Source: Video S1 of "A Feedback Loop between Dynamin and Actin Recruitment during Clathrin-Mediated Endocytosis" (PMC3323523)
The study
The authors film living NIH-3T3 mouse fibroblasts by total internal reflection fluorescence microscopy, which lights only the layer next to the coverslip, while switching the bath between pH 7.4 and pH 5.5. They test how dynamin, actin and N-BAR proteins are recruited to clathrin-coated structures.

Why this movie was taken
To compare wild-type dynamin1 with T65A, a GTPase-domain point mutant with low GTP affinity and low GTP hydrolysis. Four greyscale panels. Top: a cell transiently expressing T65A; bottom: a cell stably expressing wild type (WT). Left (TfR7): transferrin receptor tagged with pH-sensitive pHluorin, imaged at neutral pH; its spots mark clathrin-coated structures. Right: the same cell's dynamin1-mCherry, mutant or WT. Endogenous dynamin is also present. The printed clock runs from 00 to 13 min over 200 frames, so about 4 s per frame (calculated). No scale bar is given.

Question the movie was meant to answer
Where and when does each form of dynamin appear relative to the receptor spots, and do the two forms differ?

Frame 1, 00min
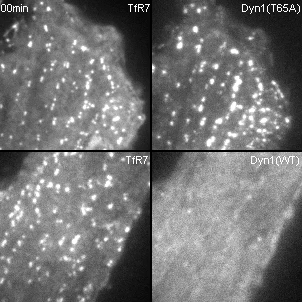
These fibroblasts take up transferrin receptor through clathrin-coated structures on the membrane facing the coverslip. Clathrin and its adaptors gather receptor into a patch, the patch bends into a pit, and dynamin, recruited from the cytosol, assembles around the narrowing neck. From other work, GTP hydrolysis by that collar drives both membrane scission and the collar's own disassembly, so wild-type dynamin normally peaks briefly as a vesicle forms. T65A binds and hydrolyses GTP poorly, so the comparison asks whether the GTPase cycle controls where dynamin is recruited, how long it stays, or both.

Both cells have concentrated receptor into many coated structures, seen as TfR7 puncta above a dimmer pool of unclustered surface receptor. Their dynamins are distributed very differently. T65A is already packed into bright puncta, most matching receptor spots in the same cell, though a row along the cell margin has little obvious receptor counterpart. Wild type is mostly diffuse, probably largely cytosolic, with only a few faint spots despite abundant receptor clusters.

So the mutant can still reach coated structures. One frame cannot show whether it lingers there or whether scission is blocked, and expression level, which may differ between the transient and stable cells, could contribute to the contrast.

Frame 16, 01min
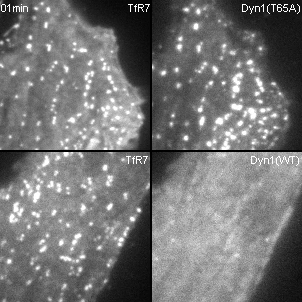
Over this minute, T65A dynamin stays on the membrane while wild type visits it only briefly. Many T65A puncta, including pairs and chains over receptor clusters in the cell interior, hold their places throughout. Wild-type spots flicker: the few seen at the start have gone, and other faint ones come and go elsewhere within a few frames. This is the first timing evidence that T65A lingers, probably because poor GTP hydrolysis slows collar disassembly. Individual molecules could still be exchanging within a stable punctum.

Receptor clusters persist in the wild-type cell too, although some rearrange, so a lasting TfR7 spot alone does not show blocked scission. In other work, one clathrin patch can release several vesicles, which would fit brief dynamin visits to longer-lived clusters.

The mutant cell's margin draws inward between two corners, and T65A spots near that edge rearrange more than interior ones, so not all mutant puncta are fixed.

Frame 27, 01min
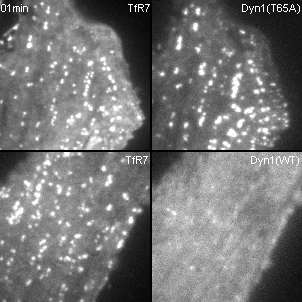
The mutant cell pushes its margin back out over these roughly 40 seconds, so the earlier retraction was part of ordinary edge dynamics. The hollow between the two corners fills with a smooth lamella, probably driven by actin assembly. The new membrane carries diffuse receptor but only small, faint T65A spots, while the heavy puncta stay behind it over established receptor clusters.

T65A puncta are long-lived but not frozen. In the interior, one loose group gathers into a bright pair while a neighbouring spot weakens and splits, and the receptor clusters at both sites rearrange similarly. Mutant dynamin probably remains attached to coated structures as they shift or remodel, although collars assembling and disassembling within a patch could look the same.

Wild type keeps flashing at changing sites for a few frames each. Its current spots, a close pair and a single, coincide with receptor clusters, so both forms reach coated structures and differ more clearly in how long they stay.

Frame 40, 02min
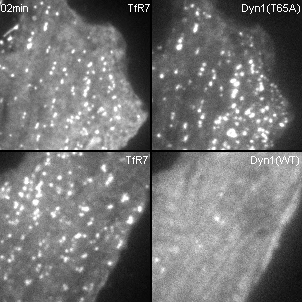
Wild-type dynamin completes brief visits while T65A stays at many of the same coated structures, though not all its sites hold steady. The wild-type pair from a minute ago lasts only a few more frames, and a new pair then brightens farther into the cell over a weak receptor patch. The large receptor clump where the first pair sat later thins into smaller spots. That order fits scission removing receptor from the surface, but clusters could simply have drifted apart, and other wild-type receptor spots remain.

Along the wild-type cell's margin, a diffuse band of dynamin roughly doubles in strength over this interval, while the diffuse receptor beneath it does not rise. It is probably dynamin in an actin-rich ruffle, or simply more cytoplasm near the coverslip, rather than recruitment to coated pits.

In the mutant cell, the central T65A chain resolves into a few heavy puncta, still over its receptor chain, while two interior puncta shrink without vanishing. Mutant collars can therefore probably lose or redistribute molecules, only slowly; poor GTP hydrolysis delays turnover rather than locking dynamin in place.

The mutant's leading corner smooths and advances slightly, and the new lamella carries diffuse receptor with little punctate T65A. Newly extended membrane alone evidently does not recruit the mutant strongly.

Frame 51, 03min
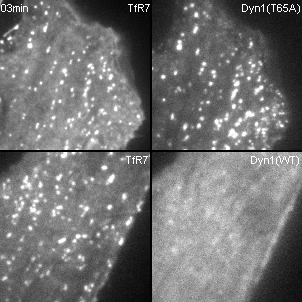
Receptor clusters alone are not enough to hold wild-type dynamin. Its spots flash at scattered sites, one brightening in the cell's interior and then vanishing within a few frames, and the interval ends with almost no distinct spots although receptor clusters remain abundant. Recruitment therefore probably needs a brief later state, such as a narrowed neck, and GTP hydrolysis then clears the protein. Receptor often leaves with it: of the flashes so far that fell on a receptor spot, 14 of 34 were followed within about 25 s by loss of more than half of that spot's signal, which fits a vesicle departing. The band along the wild-type margin thins again.

T65A still occupies its central chain and many interior sites, but the largest clump, near the leading corner, breaks down partly as the receptor cluster beneath it loosens. That could be slow collar turnover, pits separating, or occasional scission, perhaps helped by endogenous dynamin.

The mutant cell's margin pulls back, most clearly at the lower corner, and turns ragged, probably as actin-driven protrusion gives way to ruffling and retraction. Small T65A spots multiply near the lower corner, many without an obvious receptor partner. They may be early or receptor-poor pits, or mutant dynamin on other curved or actin-rich membrane.

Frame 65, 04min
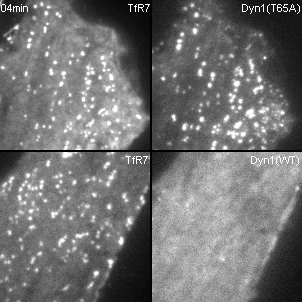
T65A stays with its receptor patches even as those patches come apart. The central chain opens from a near-continuous clump into a loose loop of separate puncta, and a heavy interior punctum resolves into a short row; receptor clusters rearrange the same way at both sites. Such matching splits suggest that mutant collars travel with individual pits, as proposed earlier, rather than being rebuilt at random places. The wild-type cell's large receptor clumps also split into strings, so this separation is not peculiar to the mutant and does not by itself report scission.

Wild type still appears only as isolated spots, most of them gone within a few frames. By the end, one sits at a receptor cluster on the cell margin and another is in the interior, near where one flashed earlier, possibly a repeat visit to the same patch.

The mutant cell pushes a thin sheet out over its concave edge and a fine spike from its upper corner; the sheet carries diffuse receptor and almost no T65A puncta, and has mostly withdrawn by the end. The lower corner pushes out to a point, while fine T65A spots trace the upper corner with almost no clustered receptor. This extends the earlier hint that T65A also binds edge membrane, perhaps ruffles, outside receptor-rich pits.

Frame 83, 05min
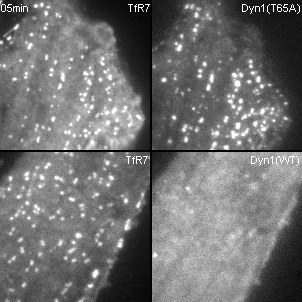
T65A seems to be turning over fastest where there is least clustered receptor. The fine mutant spots at the upper corner fade over about a minute as that edge rounds into a smooth lobe, leaving a dim, diffuse signal. This supports the earlier guess that they sat on ruffling membrane rather than on established pits, although the edge lifting from the coverslip would also dim them. The lower tip blunts, and its crowd of small spots thins.

Over receptor patches, T65A persists and keeps following their shape. One interior punctum divides into two while a neighbour stretches, and the receptor beneath each does the same. Near the lower corner, a large clump disperses into smaller puncta along with its receptor, so collars probably stay with separating pits, although some loss cannot be excluded.

Both wild-type spots from a minute ago have gone, and new ones have appeared elsewhere, one of them near a receptor cluster. Receptor patches remain numerous in that cell, so wild-type dynamin still engages only a few at a time.

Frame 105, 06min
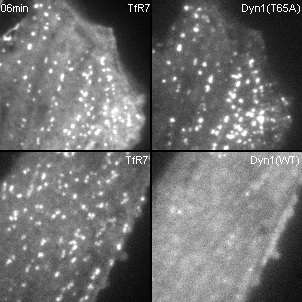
Wild-type dynamin again builds up outside receptor clusters, so edge-associated signal is not peculiar to T65A. The diffuse band along the wild-type cell's margin first thins, then thickens strongly over the last half minute and ends beside a small protrusion, while the receptor there remains in discrete spots. It is probably dynamin in an actin-rich ruffle, or simply more cytoplasm near the coverslip. Over the interior, wild type makes many visits, all but a few of them brief: the earlier spots have gone, and the current close pair is among several that flashed at different sites.

T65A keeps its central chain, but near the lower corner several mutant puncta draw together into a heavy clump as receptor spots there crowd and the surrounding surface receptor brightens. Pits can therefore gather as well as separate while carrying mutant dynamin. Elsewhere, one interior T65A punctum shrinks along with its receptor spot, consistent with slow disassembly or an occasional scission.

The mutant's upper lobe sharpens into a corner, and the margin below becomes a smooth concave arc, probably under tension.

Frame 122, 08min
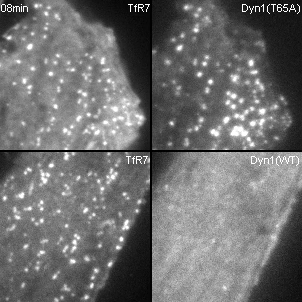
Wild-type dynamin leaves the cell margin as the edge activity there ends. The thick band of signal thins to a narrow line over about 40 seconds while the small protrusion beside it withdraws, yet receptor spots still line that margin. This fits the idea that the band reflected a ruffle or extra cytoplasm rather than coated pits. Over the interior, the earlier pair dims, others flash at new sites, and one late spot near a receptor cluster lasts at least about 10 seconds.

T65A still occupies its central chain, but the heavy clump near the lower corner breaks up as receptor there becomes less crowded. A larger T65A clump forms farther inside, over a loose receptor group that does not brighten to match; slight defocus may exaggerate its size. Mutant dynamin may therefore accumulate beyond receptor content as neighbouring pits gather.

The mutant's concave margin fills out nearly straight, probably by renewed protrusion, and a few T65A spots reappear at the upper corner without clear receptor partners.

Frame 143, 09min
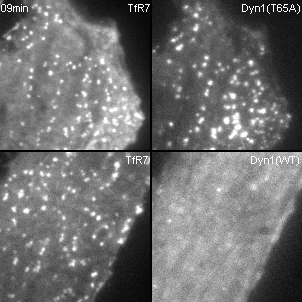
T65A stays on receptor-coated membrane as crowded pits spread apart. The large interior mutant clump opens into a bent chain of heavy puncta over about a minute, while the receptor beneath it separates into a similar chain. That makes the clump more likely a temporary gathering of coated pits than one growing collar. The central group also rearranges without emptying, so retention does not depend on fixed positions.

Wild-type receptor clusters reorganise too: one clump disperses, while spots along the margin gather into a larger one. Wild-type dynamin engages only a few at any moment, but its visits have consequences: of 12 flashes on receptor spots in this interval, 9 were followed within about 25 s by loss of more than half of that receptor signal, which fits vesicles leaving. The late spot from the last note has gone, and two of the three clear spots now lie on or close to receptor clusters. At one, beside a curved receptor string, weak patchy dynamin signal recurs throughout the interval, so wild type may revisit the same patch, although slower turnover there is possible.

The mutant's upper corner pushes outward; small T65A spots line it, then mostly fade, again suggesting faster turnover at the edge than over established pits.

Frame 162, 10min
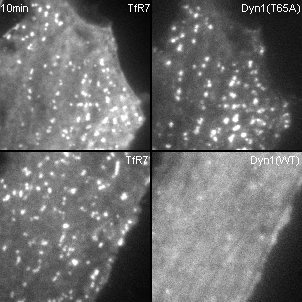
Receptor can gather strongly without recruiting wild-type dynamin. In the wild-type cell, a weak TfR7 spot near the margin more than doubles into one of its brightest clusters over about a minute, and a curved string of receptor spots draws together into a short rod. The growing cluster carries no distinct dynamin spot at any point, and the rod none at the end, though visits shorter than the 4 s sampling could be missed. Of the two spots at or near receptor clusters, one has gone and the patchy signal near the string has faded almost to background, while new flashes come and go elsewhere in the interior. This supports a late, brief recruitment step. Wild type's margin signal thickens locally as the edge above it draws in, probably ruffling again.

T65A remains on pits as they rearrange: the bent chain separates further into discrete heavy puncta, and a row of mutant spots lines up over a matching receptor row.

The mutant's upper corner retracts and sharpens, yet one T65A punctum there persists throughout without a clear receptor partner. That qualifies my earlier suggestion of fast edge turnover: some edge sites also retain the mutant, perhaps receptor-poor pits.

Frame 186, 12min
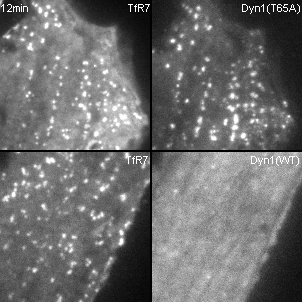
Mutant dynamin stays with receptor-coated membrane while clumps separate further. In the interior, heavy T65A puncta and their receptor partners sort into matching lines, and near the lower corner many mutant puncta become smaller and more spread out. Pits may be drawn apart along stress fibres or other cell structure, though slow dynamin loss could add to the dimming. One interior T65A punctum that was absent earlier is now distinct without a clear receptor partner, so receptor content alone does not predict mutant recruitment.

The wild-type cell remodels receptor as freely. The short rod breaks into separate spots and an interior cluster disperses, while the strong cluster near the margin persists with at most one weak dynamin flicker. Wild-type visits stay brief and at changing sites, only a few visible at once. Its thick marginal band thins again as the indented edge straightens, matching the earlier ruffle cycle.

The mutant cell's margin turns ragged, then a faint thin lamella spreads across the concave edge, carrying diffuse receptor but almost no T65A puncta.

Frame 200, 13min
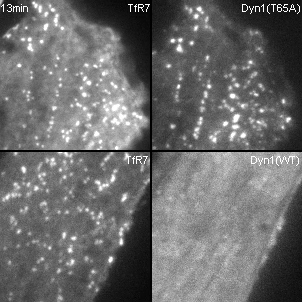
T65A ends the movie much as it began, held on receptor-coated membrane though somewhat dimmer, while wild-type dynamin is again almost entirely diffuse. The mutant's interior lines keep nearly every punctum over matching receptor spots, and a group deeper in the cell gains a heavy punctum where a receptor spot also strengthens. One qualification: the T65A punctum I noted without a clear receptor partner has gone, so the mutant can also make shorter visits.

Wild type still reaches the membrane: several interior spots, two of them bright, flash partway through and vanish within a few frames. Receptor clusters persist and rearrange, some gathering into an arc. Its marginal band thickens locally, probably another ruffle.

The mutant's pointed upper corner rounds into a lobe, and thin folds ruffle along the edge with little punctate T65A.

Across the movie, both forms reach coated structures but differ in residence, probably because weak GTP cycling slows collar disassembly. They also differ in what follows: about half of wild-type flashes on receptor spots precede loss of most of that receptor, against about one in ten when a T65A punctum goes. That fits vesicles leaving after wild-type visits, but neutral-pH receptor images do not detect scission itself, and expression level remains a possible contributor.

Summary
Fibroblasts gather transferrin receptor into clathrin-coated structures. From other work, dynamin assembles around the pit neck, and GTP hydrolysis drives scission and the collar's own disassembly; in these fibroblasts wild-type dynamin1 peaks 2–4 s before a vesicle is detected (PMC3062526).

From 00 min, T65A dynamin occupied many receptor-marked structures, while wild type was mostly diffuse. T65A puncta held their sites for minutes, whereas wild-type spots usually vanished within about half a minute. Between 04 and 09 min, T65A followed receptor patches as they split, gathered and spread: the central chain opened at 04 min, and a large interior clump formed by 08 min and separated by 09 min. T65A still lay over matching receptor spots at 13 min.

Wild-type visits were few at any moment but numerous overall, roughly 220 bright ones in the interior, and often ended with receptor loss. Receptor clusters also persisted in the wild-type cell, so lasting receptor spots do not by themselves mean blocked scission. Both cells' margins protruded, retracted and ruffled. Wild-type signal thickened along its margin most strongly at about 02–03 min, again at about 06–07, and weakly at 10 and 13 min.

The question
The movie answers where and when for both forms, and they clearly differ in these two cells. Both reach receptor spots. About three quarters of T65A puncta lie on one throughout, and a quarter of bright T65A tracks last over 3 min, some the whole movie; T65A over strong receptor lasts longest. Most bright wild-type visits also land on receptor, but typically last about 25 s, after receptor has built up for a minute or more. About half of those on a receptor spot are followed within about 25 s by loss of most of that spot's signal, against about one in six expected for similar spots and about one in ten when a T65A punctum goes. Some spots of either form lack a clear receptor partner, and one soft wild-type patch lasted minutes.

Slow collar disassembly is the likely cause of T65A's persistence. Receptor loss after wild-type flashes fits vesicles leaving, but neutral-pH imaging does not detect scission itself. Possible expression differences, one cell per form and endogenous dynamin limit the inference, although T65A also persisted in another cell filmed before drug in the same study.

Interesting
Wild type returned to the same sites about twice as often as expected by chance. Repeated vesicle release from one patch would explain this, as seen in other work (PMC3062526); I am fairly sure of the repeats, not of the releases. Alternating the bath pH during such visits would test it.

Some T65A spots near the mutant cell's edge lacked clear receptor partners; many were short-lived, but one at the upper corner lasted through an interval around 10 min. They could be receptor-poor pits, ruffles or other curved membrane. I am moderately sure of the mismatch, since dim receptor could be missed. Adding clathrin and cortactin markers would separate these possibilities.

Wild-type signal thickened repeatedly at the margin during edge activity while diffuse receptor there did not rise with it. Dynamin may join actin-rich ruffles, or more cytoplasm may lie near the coverslip. I am confident of the thickening, not of recruitment; comparison with a soluble fluorescent protein, plus Arp2/3 inhibition, would distinguish them.

